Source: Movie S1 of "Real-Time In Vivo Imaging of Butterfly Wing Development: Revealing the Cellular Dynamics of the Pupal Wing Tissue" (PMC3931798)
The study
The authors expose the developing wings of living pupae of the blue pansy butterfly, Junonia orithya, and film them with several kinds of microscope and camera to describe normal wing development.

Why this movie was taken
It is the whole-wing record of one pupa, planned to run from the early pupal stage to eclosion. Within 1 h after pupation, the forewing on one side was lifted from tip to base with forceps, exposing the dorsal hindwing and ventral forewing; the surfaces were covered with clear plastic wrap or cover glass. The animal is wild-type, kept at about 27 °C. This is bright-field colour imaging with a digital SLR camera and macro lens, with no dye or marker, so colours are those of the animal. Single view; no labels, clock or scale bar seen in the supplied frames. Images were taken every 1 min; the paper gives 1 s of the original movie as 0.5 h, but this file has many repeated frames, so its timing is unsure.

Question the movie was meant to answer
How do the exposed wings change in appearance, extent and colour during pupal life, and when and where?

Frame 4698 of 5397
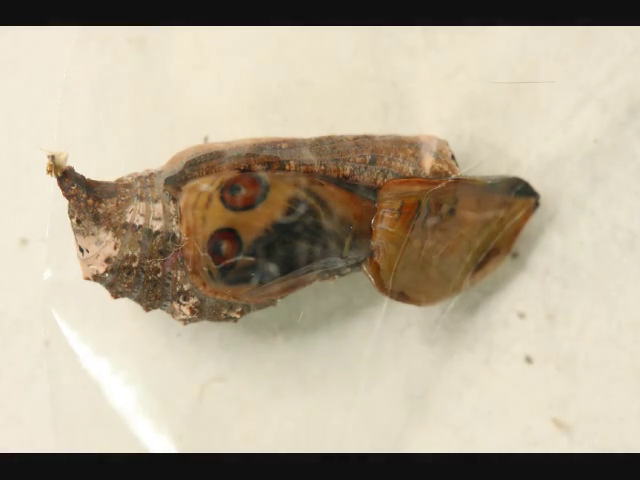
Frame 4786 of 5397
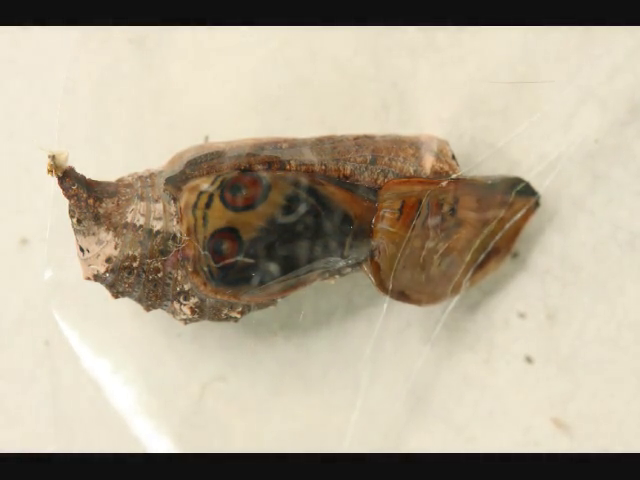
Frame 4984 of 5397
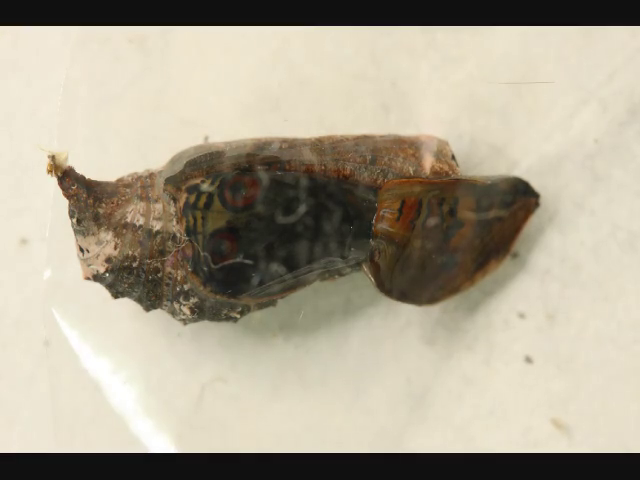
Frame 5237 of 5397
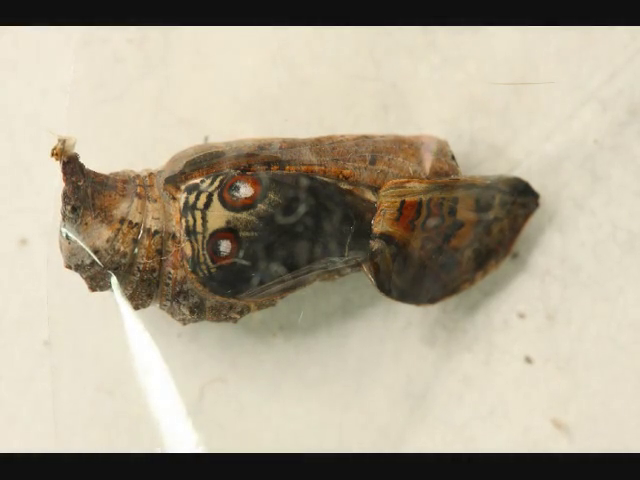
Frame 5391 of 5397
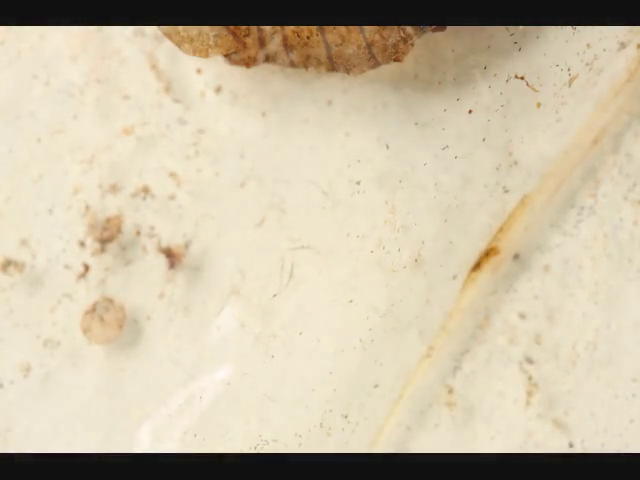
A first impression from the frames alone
Eyespot centres that looked black turn bright white. At 4698-5083 the centres are dark, with at most a tiny pale dot; at 5237 both hold a broad, ragged, speckled white pupil. A black-pigmented area cannot readily become white by synthesis. Inference: colourless pupil scales were optically clear while wet, showing dark scales or tissue beneath, and began scattering once air surrounded them. This is a sharper test of the fluid-to-air explanation than the return of cream and red, and implies that apparent blackening of the centre was partly false.

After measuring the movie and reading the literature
Dim eyespot centres abruptly turn white before emergence
In two filmed blue pansy pupae, the dim centres of all three visible hindwing eyespots turned white abruptly at the end of wing colouring, together with other pale parts of the wing, most likely because fluid around already finished pale scales was replaced by air, although the air itself was not seen.

The decisive tests, wetting and drying finished eyespot centres and lifting their cover scales, cannot be run on these movies. What follows separates what is seen from its untested cause.

Seen: all three eyespots in the two pupae filmed to this stage turned from dim to white in one abrupt step. In the whole-wing movie this happened between frames 5212 and 5230, when the anterior centre rose from 60/46/33 to 197/184/157 and the posterior from 49/43/36 to 159/148/128. The paper behind did not change, nor did the wing move. In Movie S6 the centre rose from 58/78/104 to 202/211/221 within 12 file frames, and scale texture became visible.

The first reader placed the change correctly but called the centres black. They were pale while the red ring formed, dimmed slowly, and stayed lighter than black background. In the posterior eyespot the coming white was traceable throughout (correlation 0.87), in the anterior only weakly (0.50). A crescent in the anterior centre did become as dark as black scales and afterwards remained dark with white speckles.

The whole wing took part. Pupils brightened 3.3 to 4.7-fold, cream about 2.2-fold, red mainly in the red channel, black background 1.2-fold. This suits pale scales regaining reflection when fluid is replaced by air, as oil immersion of Junonia scales would predict (PMC7138606). Two measurements weaken it: the black ring also rose 1.5-fold and the dark crescent 2.3-fold, so clearing of the cuticle or cover may contribute. I hold the fluid-to-air account at about 75%.

The timing differs between pupae. The main pupa was displaced about 1.5 h later by the inferred clock; the S6 pupa shows no emergence and stays white for the remaining roughly 48 h. The change therefore cannot be called a sign of imminent emergence in general.

The source paper shows both ends, in Figures 9b and 1d; its other figures of these pupae (2, 7, 8) stop earlier or measure other things. The nearest paper, PMC6237780, reports the early white and its narrowing by black; the abrupt late whitening was not found in the passages read, though its videos could not be viewed. Whether that narrowing is partly optical remains weakly supported: the pale area regrows in three of three eyespots, but much of this precedes the switch and depends on threshold.

In sum: a real, repeated event with an ordinary likely cause.

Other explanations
1. The pupal cuticle or cover film lifts away or clears, turning a hazy view sharp: about 17% as main cause. For: texture sharpens in the same step, and black areas brighten too. Against: removal of a veil should not raise pupils 3-5 times and black background 1.2 times. It may be part of the same drying event, and the movies cannot separate the two.
2. New white pigment, or bleaching of black: about 3%. The jump is fast, involves cream and red, and the centres were pale earlier.
3. Glare or wrap movement: about 3%. Glare does move on the abdomen at 5212-5230; but the white is pupil-shaped, persists to 5266, and recurs in S6.
4. Exposure, gain or focus: about 2%. Excluded in S1 by constant paper; not fully in S6, where there are colour or focus steps at 2101 and 2335 and a general brightening at 2299.
Air entering the scale interior rather than the space over the wing is a variant of the best explanation, not separable here.

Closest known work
NEAREST: PMC6237780 (passages opened), same group, reanalysis of earlier J. orithya hindwing images: the focal white is structural, appears as early as the red ring and is narrowed or overpainted by black; a pre-eclosion stage is named. Left as new: the abrupt late whitening, its timing and its colour-dependent gains; its figures and videos could not be viewed, so they may show it.
PMC7138606 (passages opened): oil immersion removes reflection from adult Junonia scales. Same optics, not a live pupa.
PMC5090330 (passages opened): Hypolimnas cover scales change appearance with the ground scale beneath. Dry adults.
PMC8320941 (passages opened): lycaenid pupal imaging with a pre-eclosion stage; no such switch in passages returned.
PMC5899422 (abstract only): unpigmented scales in moth white spots.

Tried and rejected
Illumination drift in S1 (paper constant); wing motion (0.1 px); glare; splicing (successive differences 1-5 counts until displacement at 5275). A drying-front direction: the time map is patchy at 9-frame spacing, no claim. Pale-area regrowth as proof of reversed overpainting: threshold-sensitive and mostly before the switch, demoted. My earlier wording that the S6 change is 'just before emergence' is withdrawn: no emergence is visible. S6 fixed boxes after 2335 dropped because the view shifts about 25 px. The white flood ending S2 was not used.

